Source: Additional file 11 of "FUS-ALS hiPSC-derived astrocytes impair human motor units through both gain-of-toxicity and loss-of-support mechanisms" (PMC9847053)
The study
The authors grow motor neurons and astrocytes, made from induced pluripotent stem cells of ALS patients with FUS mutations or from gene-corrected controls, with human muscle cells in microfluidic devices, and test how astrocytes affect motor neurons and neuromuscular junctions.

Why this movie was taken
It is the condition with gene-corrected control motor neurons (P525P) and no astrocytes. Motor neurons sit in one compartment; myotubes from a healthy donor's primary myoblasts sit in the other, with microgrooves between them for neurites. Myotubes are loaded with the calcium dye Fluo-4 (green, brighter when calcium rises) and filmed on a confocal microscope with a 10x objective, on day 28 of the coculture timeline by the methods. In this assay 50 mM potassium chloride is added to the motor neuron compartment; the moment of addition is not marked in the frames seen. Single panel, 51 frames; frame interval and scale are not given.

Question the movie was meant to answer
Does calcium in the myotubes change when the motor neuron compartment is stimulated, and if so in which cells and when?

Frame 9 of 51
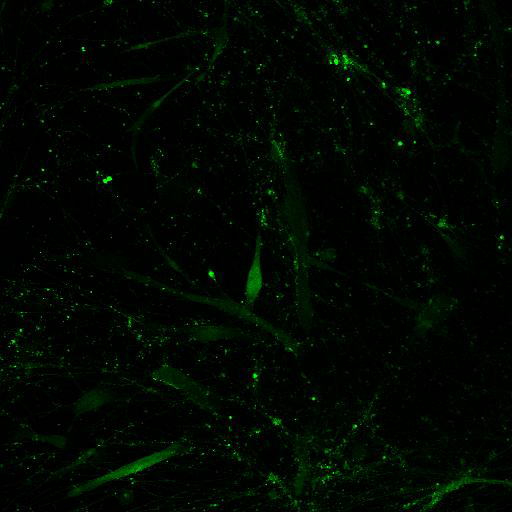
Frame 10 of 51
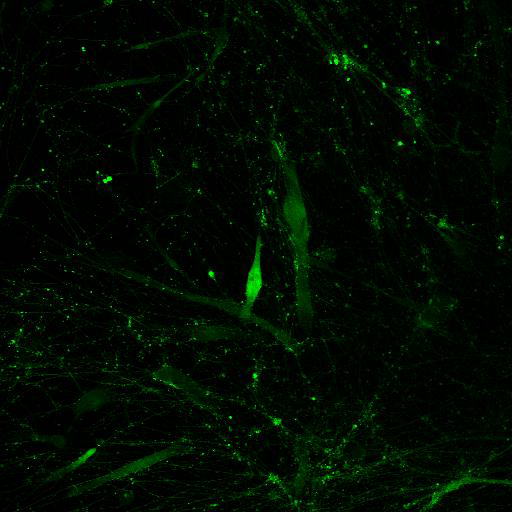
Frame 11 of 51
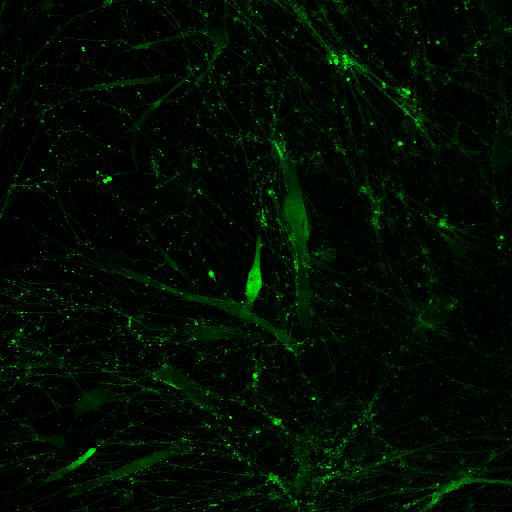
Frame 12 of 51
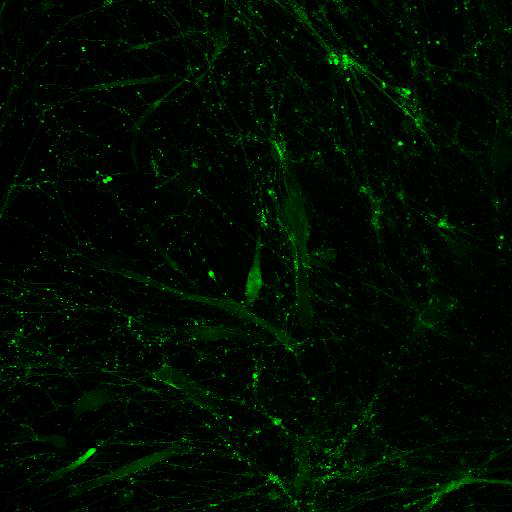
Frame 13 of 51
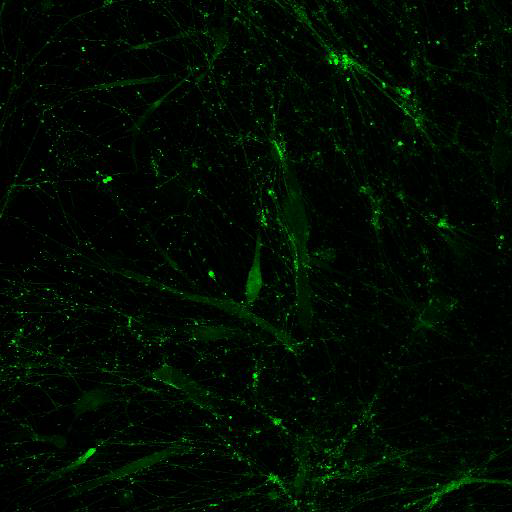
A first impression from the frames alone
One muscle cell fires repeatedly only while axonal calcium is raised, and its peaks weaken as the axons clear. Seen: this cell is dim through frame 9, rises about threefold in frame 10 and further in frame 11, then peaks again near frames 16, 20 and 23, the last peak clearly lower. It shows no clear transient from about frame 27, when axonal Fluo-4 is nearly back to rest. Inference: its on-off window and fading amplitude match graded, prolonged synaptic drive better than most signals in this field. Store depletion after one trigger, or direct depolarization by leaked potassium, would also give a fading train. It is the best candidate for a functional junction in this movie, but it is one cell in one surge.

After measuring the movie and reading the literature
One muscle cell flickers while nearby axons are active
During one surge of nerve-fibre activity, one small cell among the muscle cells brightened four times and then went quiet, but its pulses do not follow the nerve signal step by step and no test in the movie shows that a nerve-muscle contact caused them.

No test in this movie can show that a synapse caused the signal. That would need receptor block, repeated KCl additions, a control without neurons or stimulus, and staining of this cell. Two weaker tests could be run, and both went against the synaptic reading.

What is seen is clear. A small spindle-shaped cell at the lower left rests near 25 grey levels, jumps to 83 and 117 in frames 10 and 11, and peaks again at frames 16, 20 and 23 before settling. Above its own background the peaks are 6.0, 4.4, 4.7 and 2.5 times rest. The neighbouring myotube decays smoothly through every peak, so flicker, focus and bleed-through do not explain it. Compression cuts the cell's end square but does not make its time course.

The description needs correcting. Peaks two and three are equal although local axonal signal fell by a quarter. Axons near the cell still hold 23-31% of their rise at frame 27. The axonal trace is one smooth surge, and its correlation with the cell disappears once the slow decline is removed.

The train occurs in 1 of 14 previously quiet muscle regions, and a strong first response in 3 of 14. Those three start within two frames of the axonal surge, so the stimulus very probably evoked the burst (0.9). Axonal transmitter is the likeliest trigger (0.55), leaked KCl the main rival (0.25). A second myotube rebounds at frame 19, but shifting its trace in time gives an equally good match with this cell, so shared drive is unsupported.

None of five other movies repeats the four-event train. In file 7 one muscle cell fires twice during the surge. In file 10 one myotube starts firing 17 frames after the axons rise and continues as they fall. With KCl directly on muscle, 3 of 5 regions rise again after partial recovery, although all five stay well raised for longer than this cell. The pear-shaped cell here fires throughout. Repetition alone therefore does not mark a junction.

The paper reports KCl-evoked influx and plots a single-humped representative curve for this condition; it does not describe trains. The nearest paper opened shows that stimulating human motor neurons raises myotube oscillation frequency for about a minute, blocked by tubocurarine. Spontaneous activity in myotubes without neurons is also reported. What remains new is small: axonal and muscle calcium seen together in one cell during one surge.

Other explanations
Trigger rivals:
1. Leaked KCl depolarizing muscle directly (0.25). For: the long myotube responds at f9 when axons are only 10-14% of baseline up; direct KCl gives a second rise in 3 of 5 ROIs, the clean example being a spindle like this one. Against: only 3 of 14 quiet ROIs respond strongly; this cell is at 1.35-fold by f26, whereas all 5 direct-KCl ROIs are still 1.75- to 3.9-fold at f25, though that dose is larger.
2. Spontaneous burst that coincided (0.1). For: the pear cell is spontaneously active in this field, so spontaneous firing exists. Against: onset in the surge frame with two others; no event in the other frames.
3. Another cause, including mechanical disturbance by adding fluid (0.08, untested).
4. Bleed-through, focus, compression or brightness (0.02). Against: the ring changes by 5 grey where the cell changes by 90; the neighbouring myotube is smooth at each event.
Rhythm rival, compatible with any trigger: intrinsic oscillation or store cycling (0.45). For: repetitive firing without a matching axonal signal in the pear cell and file 10. Against: intervals shorten and peak 3 is not below peak 2, unlike simple depletion.
Identity: spindle shape fits a small myotube or unfused myoblast; no stain decides. Fig. 3F shows only about 65-92% of nuclei positive for single muscle markers.

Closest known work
NEAREST, PMC8647380 (opened by passage): stimulating human iPSC motor neurons raises myotube calcium oscillation frequency for about 60 s, followed by recovery; tubocurarine prevents it. Same: a self-ending run of myotube transients linked to nerve activity. Differs: light stimulus, replicates and blocker, spontaneous oscillations beforehand, no axonal calcium alongside. Left as new here: only that axonal and muscle calcium are seen together for one cell in one KCl surge.
PMC13759529 (opened by passage): FUS-ALS compartment device, 10 mM KCl, myotube response blocked by tubocurarine; spontaneous myotube calcium activity in monoculture is not blocked, which supports the intrinsic rival. Averaged traces, not single-cell trains.
PMC12817423 (opened by passage): glutamate on human motor neurons, muscle transients blocked by bungarotoxin and tubocurarine.
PMC4672046 (opened by passage): human myotubes fire repetitively on their own and give repeated transients with field pulses.
PMC13264364 (opened by passage): cholinergic agonist evokes myotube calcium transients through depolarization; no axons.

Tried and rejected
- Coupling of the four events to axonal calcium: none after detrending; 17 points, so weak coupling would be missed.
- Amplitude graded stepwise by axonal calcium: rejected, peaks 2 and 3 equal.
- Shared drive at f19: my first reading leaned on it; the shift test does not support it (second of 12 shifts). The diagonal cell also rises at f19 but touches the active pear cell.
- 'Static puncta' mask: contaminated by the pear cell, discarded.
- Automated repeat detection: found the pear and file 10 cells but split the narrow target; manual ROIs used. The one-frame rise rule of a check misses the pear cell because that cell's own late activity sets its noise level, so pear repeats rest on a check.
- Some repeat hits in files 7, 12 and 13 are axon or drift regions, not counted.
- Files 3-6 are astrocyte recordings and file 9 was not opened (five-movie limit).

